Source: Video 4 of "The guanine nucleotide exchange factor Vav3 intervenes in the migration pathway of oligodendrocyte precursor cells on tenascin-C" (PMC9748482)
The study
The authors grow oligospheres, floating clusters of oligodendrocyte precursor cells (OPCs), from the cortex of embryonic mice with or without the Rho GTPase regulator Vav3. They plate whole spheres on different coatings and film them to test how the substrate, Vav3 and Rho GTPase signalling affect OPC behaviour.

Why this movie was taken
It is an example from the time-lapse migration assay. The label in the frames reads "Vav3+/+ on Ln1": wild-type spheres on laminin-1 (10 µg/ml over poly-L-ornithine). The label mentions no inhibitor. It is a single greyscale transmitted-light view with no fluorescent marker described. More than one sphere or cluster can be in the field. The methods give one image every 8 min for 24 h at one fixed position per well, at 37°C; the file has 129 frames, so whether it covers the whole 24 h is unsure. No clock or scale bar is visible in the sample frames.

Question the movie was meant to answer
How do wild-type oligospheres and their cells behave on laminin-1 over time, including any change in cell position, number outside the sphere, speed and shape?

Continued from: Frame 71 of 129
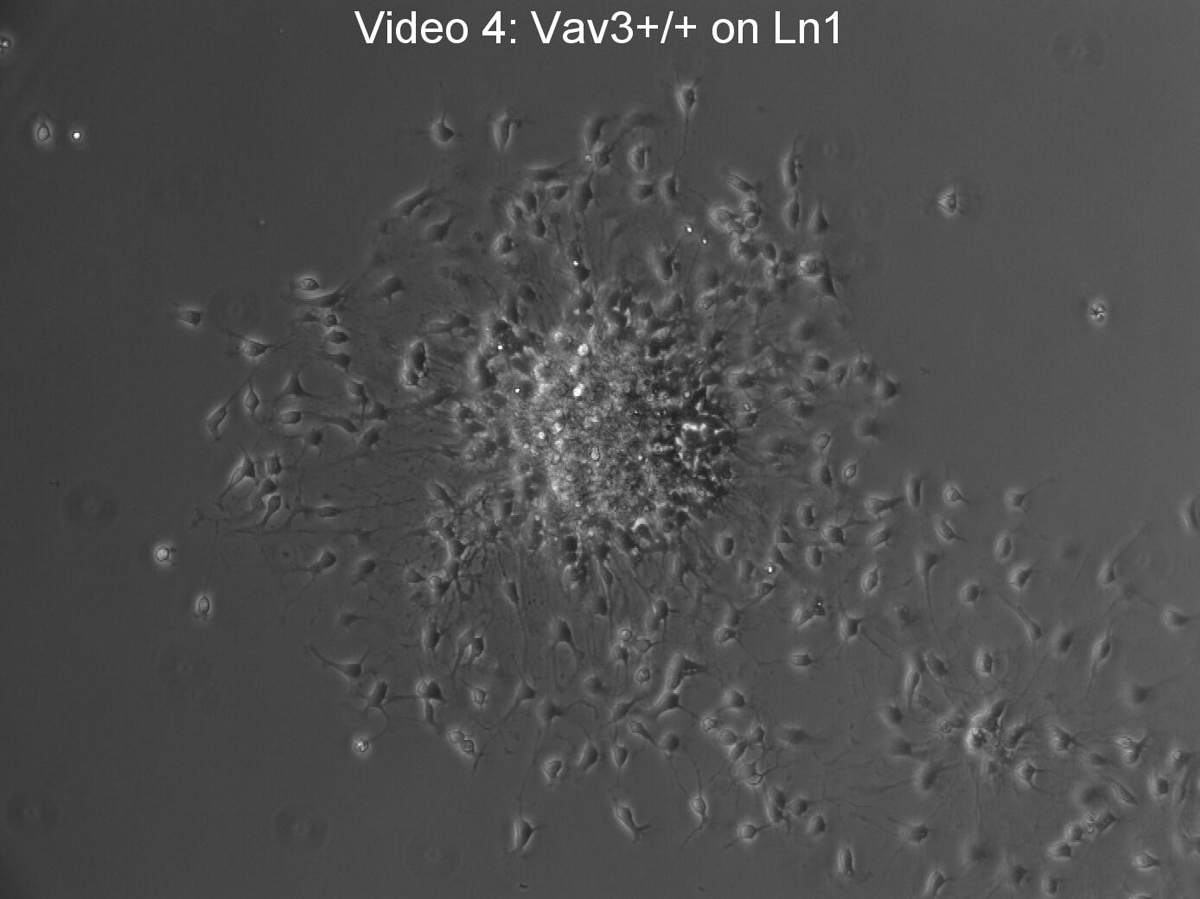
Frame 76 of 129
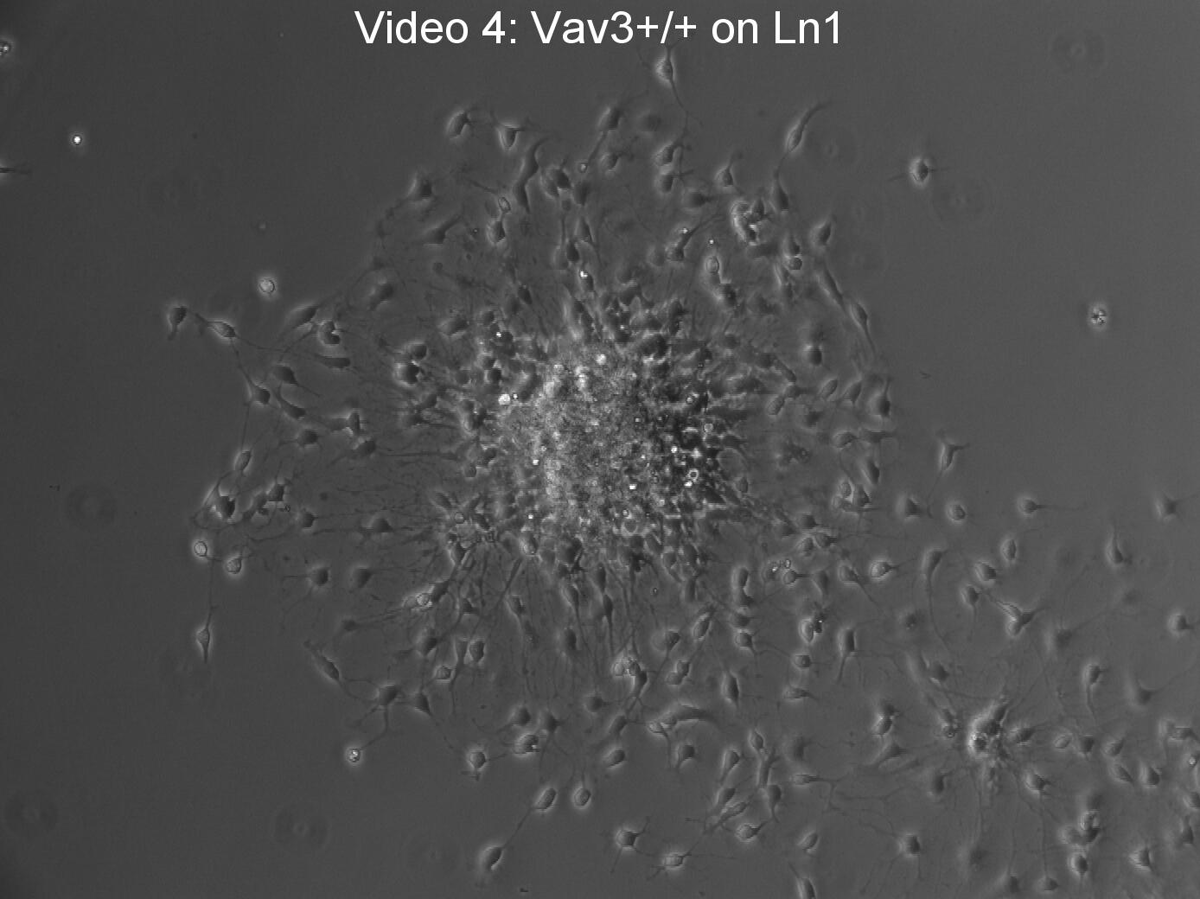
The OPCs keep exchanging outward runs for pauses, so about 40 min of movement extends the halo only locally. Above the sphere the leader advanced one to two soma lengths, still trailing a long process, and a cell below it on the opposite side crept farther onto bare laminin. The lone cell to the right drifted toward the halo again, then stalled with processes on both sides, so its last turn was temporary.

The rounded far-left leader shifted inward, and two compact, bright cells now sit side by side near it. They are not daughters: the second cell came out of the halo, passed through an elongated shape and rounded beside the leader. Nearby, the follower that had slipped past moved slightly outward, leaving a thin process behind. Farther up, cells have drawn into a loose, process-linked line, probably transient like the earlier one.

Several somata now queue radially just below and to the right of the core, which modestly revives shared tracks. The solitary left cell has nearly left view again. The thick core persists.

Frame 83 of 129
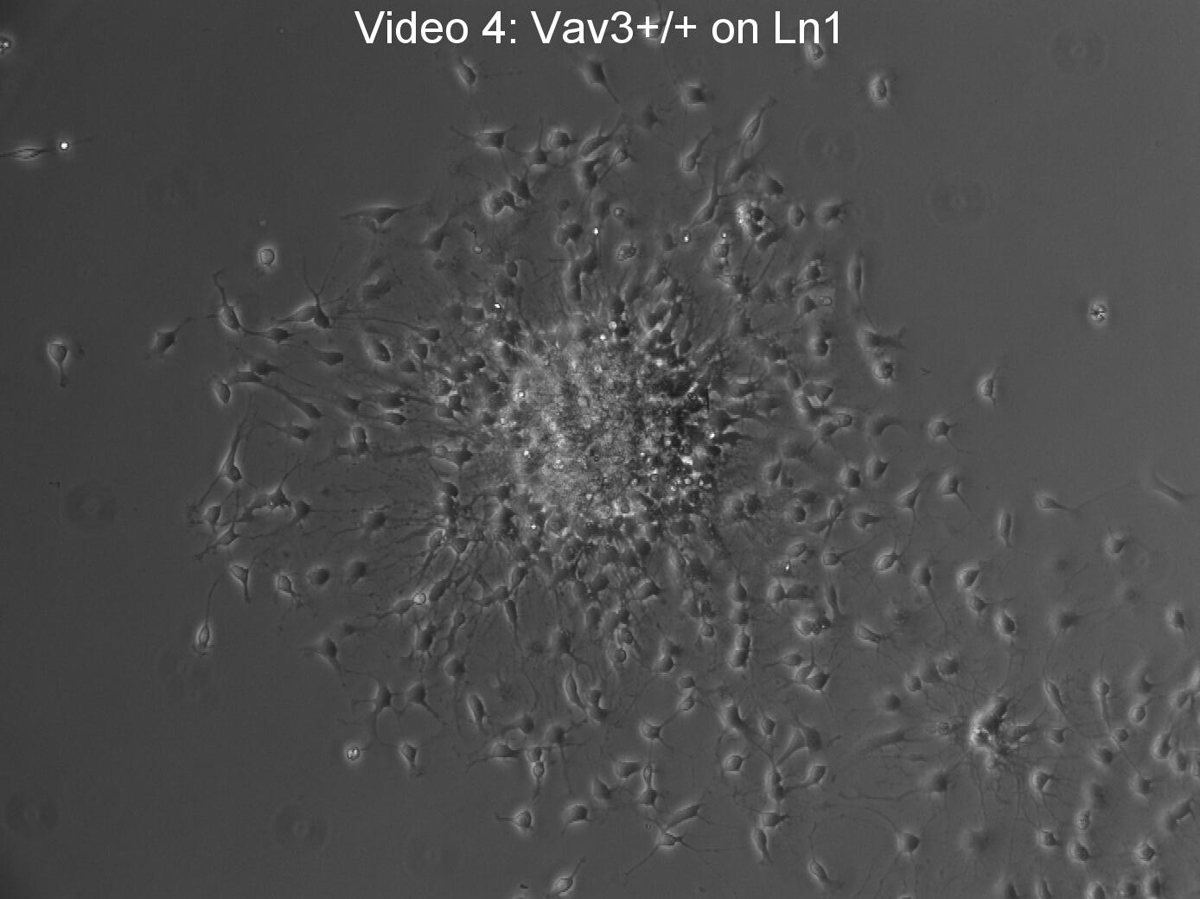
The OPCs keep running, pausing and turning, and the upper rim of the large halo is now the most active. The lone cell there drew in its opposing processes, became compact and moved three to four soma lengths, mostly along the halo's edge. Two other rim cells advanced outward by roughly two. The switch from bipolar to compact fits one front winning and the other side releasing, probably through local Rac-type protrusion and rear contraction.

On the far left, the slender solitary cell's soma came back into view, and a second cell entered from outside the field and moved inward. Traffic therefore crosses the boundary both ways, and isolated cells can head toward the sphere.

The two rounded far-left cells, which had met rather than divided, have moved apart and regrown processes, so their rounding was a temporary retraction. The follower beside them turned back to touch them, then ran outward again. The nearby process-linked line has largely loosened as its outer cell edged away, so it was also transient. The thick core persists, with somata still crowding its lower margin.

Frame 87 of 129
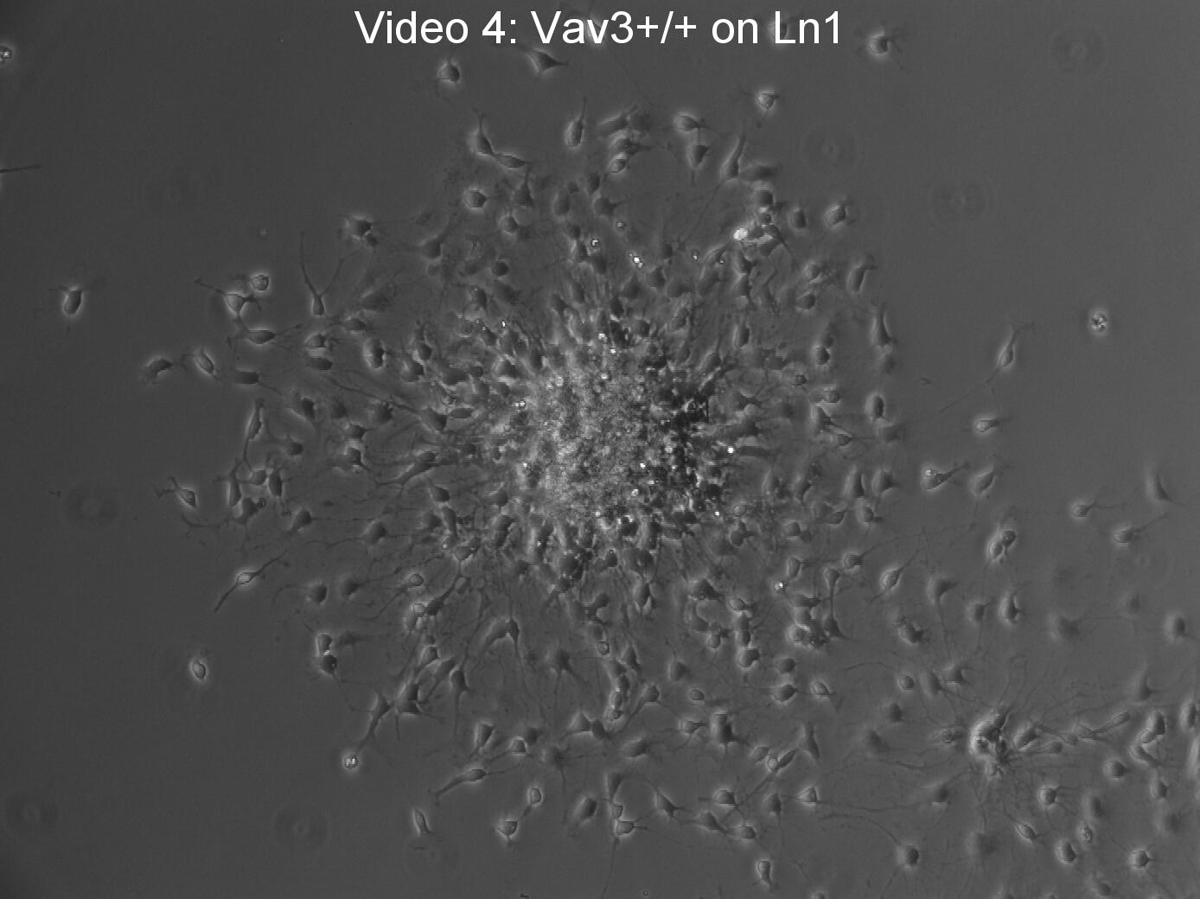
The OPCs keep crawling with little gain in halo width, but below the large sphere they briefly reorganise from a crowd into a file. A compact knot of somata just outside the core's lower margin strings out within about 32 min into a narrow, touching line that reaches cells farther out. A second file to its right holds together throughout. This strengthens the shared-track idea near the core, probably because cells adhere to neighbours or their processes as well as to laminin; true chain migration remains unproven.

Singles still steer themselves. The slender far-left cell drew a bright particle along its process to its soma and has left view again, showing only a process. The other solitary cell ran along the halo's edge by about two soma lengths. A lone cell on the opposite side moved sideways, trailing a long process. The bright, rounded far-left cell now touches a neighbour that approached it, so pairing here does not demonstrate division.

Two other small, bright cells barely moved and may be poorly attached or dying, so including them would lower the average speed. The thick core persists.

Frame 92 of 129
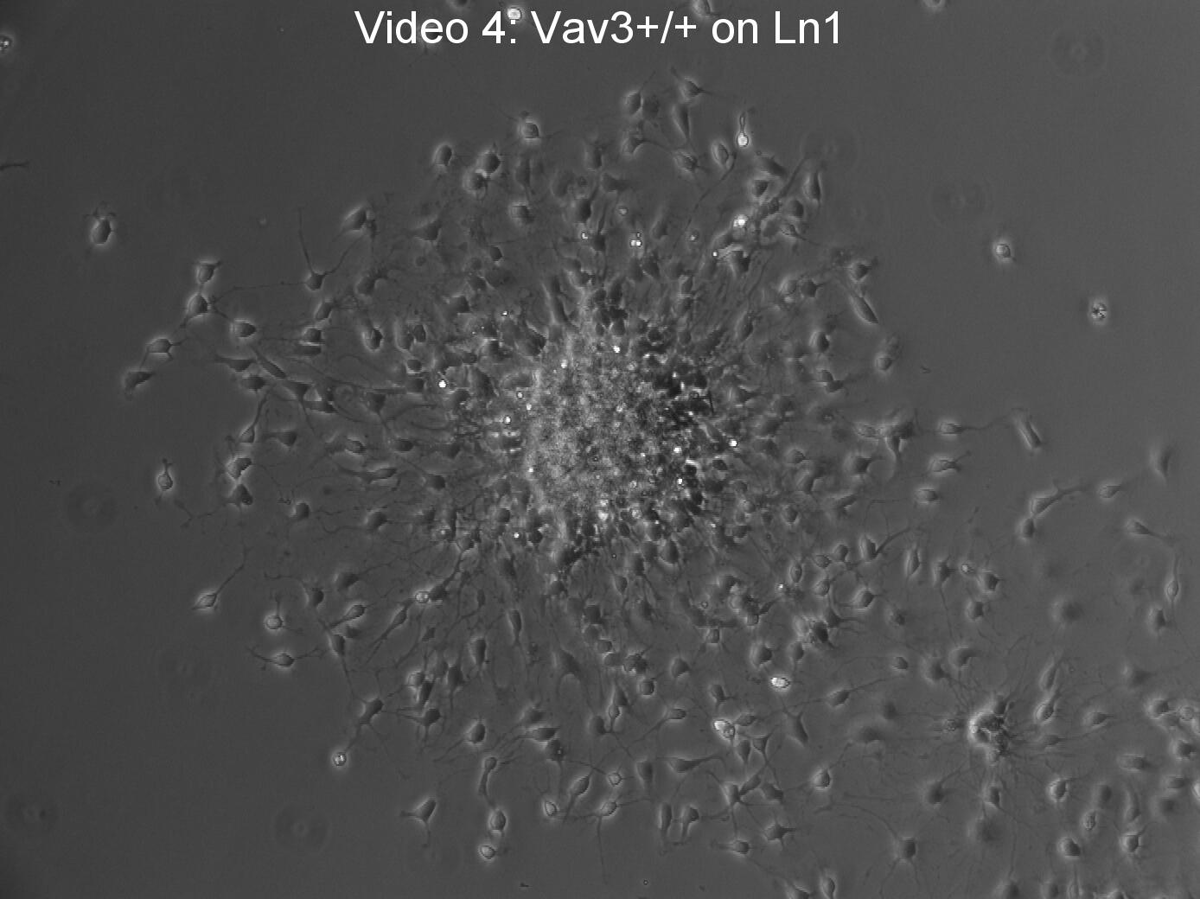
The OPCs keep forming and dissolving short-lived groupings, so about 40 min of crawling again adds little halo width. The touching file below the large sphere has broken into scattered cells, and its right-hand companion has loosened too. This weakens the shared-track idea I strengthened at frame 87: contacts there seem brief, not a stable chain. Yet above and to the right of the core, a knot of somata has drawn out into elongated cells and processes aligned radially, so neighbours or their processes may still guide cells temporarily.

Singles turn freely. The lone cell on the right apparently lost its long processes and travelled about four soma lengths, compact, along the halo's edge. The solitary left cell ran along the edge, then slowed, while a compact cell lower down moved inward to rejoin the halo. The far-left pair moved outward.

A few cells have just become bright and rounded, from retraction or possibly mitosis; no cleavage is visible. The granular bright cell outside the halo hardly moved, consistent with poor health. The thick core persists.

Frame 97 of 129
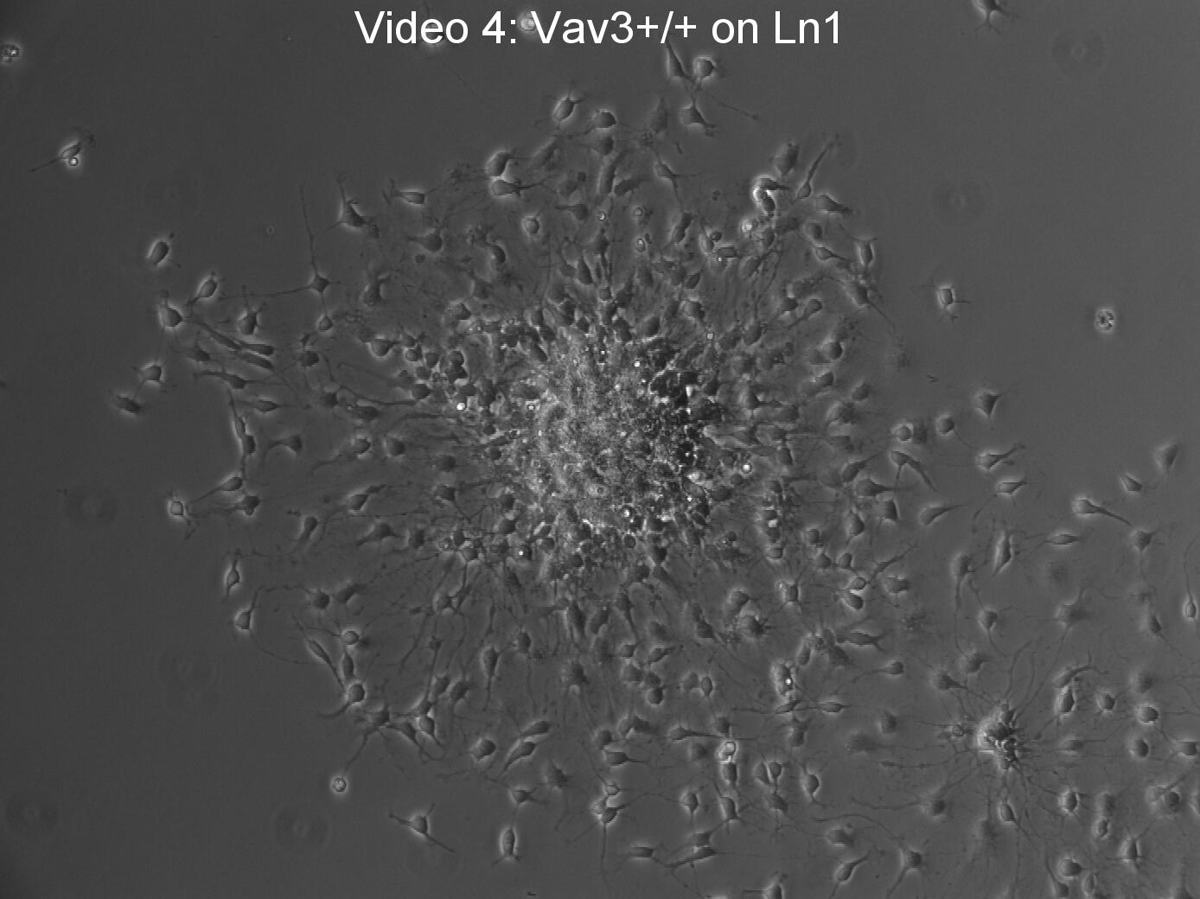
The OPCs at the sparse edges have turned inward, so about 40 min of active crawling redistributes cells while barely widening the halo. The solitary left cell moved about three soma lengths to rejoin the far-left group, and behind it the slender cell that had left only a process in view re-entered, still carrying the bright particle it had picked up. The compact lone cell on the right paused, then crept toward the halo, and an elongated cell below it also doubled back. A shared attractant could explain this, but at the upper rim a few cells edged outward, so random repolarisation remains enough.

The bright, rounded cell at the upper right stayed bright for two frames with a beaded process, then was replaced by a bright crescent against neighbouring cells, with small fragments left where a process had lain. No cleavage is visible. A dying cell covered by a neighbour fits this better than mitosis, though a retracting cell is not excluded. In the far-left group, several cells elongated side by side, perhaps aligning by contact.

More separate somata stand out along the large core's margin, consistent with continued unloading, although its interior stays thick.

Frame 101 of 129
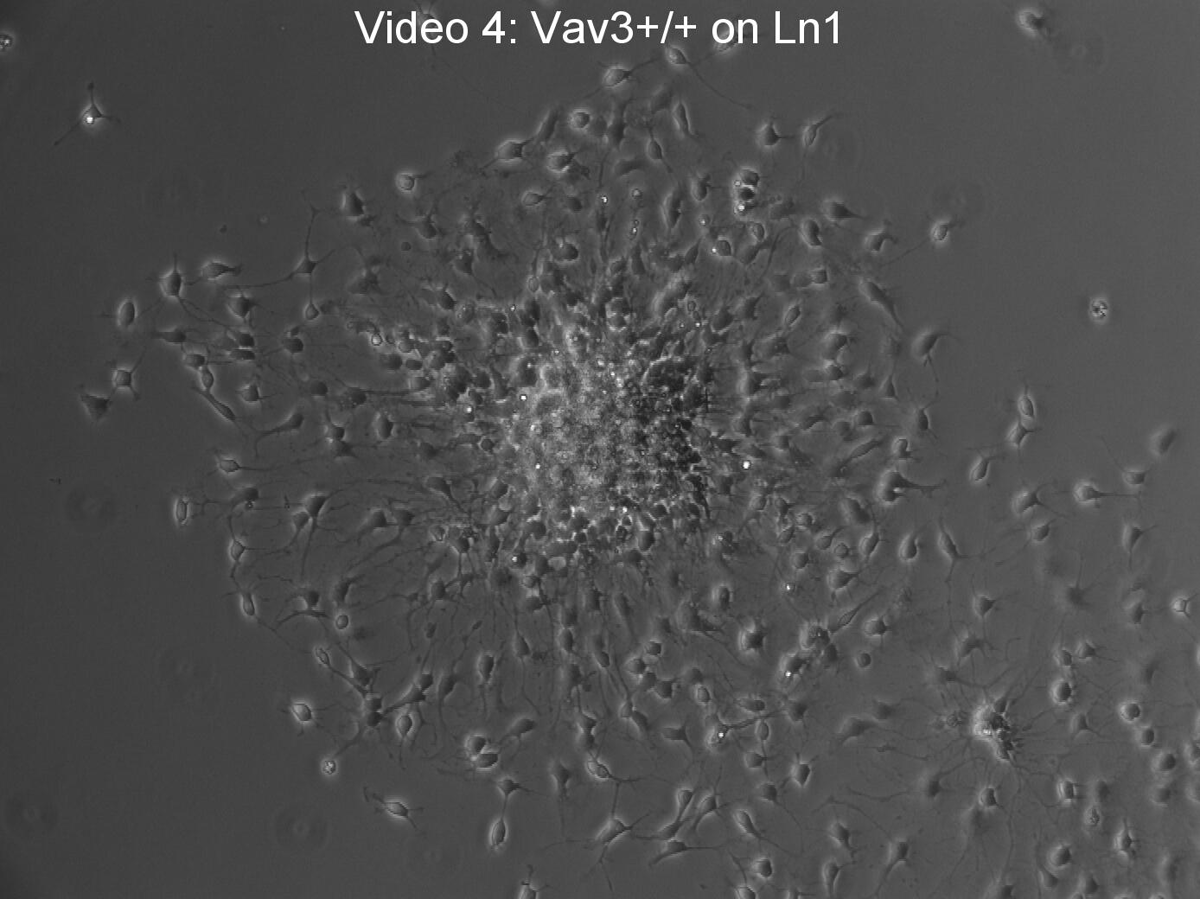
The OPCs keep reassorting through brief, self-directed runs, and in about 32 min no grouping or direction takes over. In the far-left group, the cells that had elongated side by side have separated into mostly compact cells, so that alignment was transient too, and its outermost members have edged outward by about a soma length. A compact cell also left the lower-left bundle for bare laminin.

The lone cell on the right gave up its approach and ran two to three soma lengths along the halo's edge, trailing a long process back toward it. The cell that re-entered at far left also moved sideways and now bears several processes, probably competing fronts. Both weaken a shared attractant and favour random repolarisation.

At the upper right, the bright crescent shrank to a small bright particle lodged against two compact cells, so the knot there is probably live neighbours holding the remains of a dead one. Beside the core's upper-left margin another cell brightened and rounded, then shrank within about 16 min to a small ball with loose fragments and no daughters, which fits death.

The thick core persists.

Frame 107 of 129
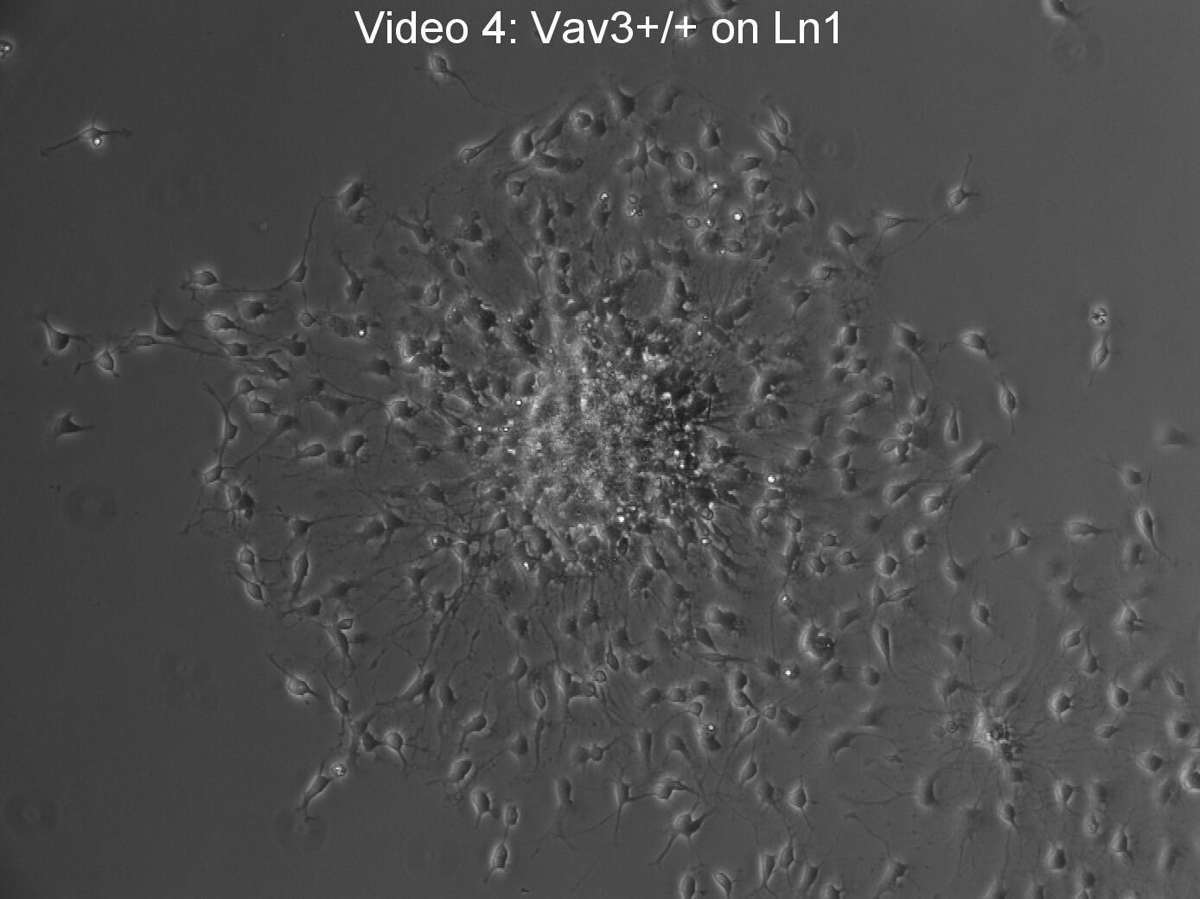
The OPCs again favour outward runs at the sparse left edge, but this pushes out one local salient rather than the whole halo. Over about 48 min the outermost far-left cells advanced roughly two soma lengths onto bare laminin. Several followers lie behind in a loose, process-linked line, a grouping that has so far been transient here.

Elsewhere polarity is still chosen cell by cell. The isolated left cell, which bore several processes, became bipolar with little net travel, as if competing fronts had narrowed to two opposed ones. The lone right cell turned outward by about a soma length, its long process still reaching back to the halo. Another cell crept up to the granular, immobile one, while a cell near the upper edge moved inward.

The dark knot at the upper right has opened as its two cells spread and moved apart, one of them regrowing a process, while bright particles stay among them. This shows that the knot held living OPCs around remains that did not recover, though debris shed by dispersing cells could look similar. The large core persists.

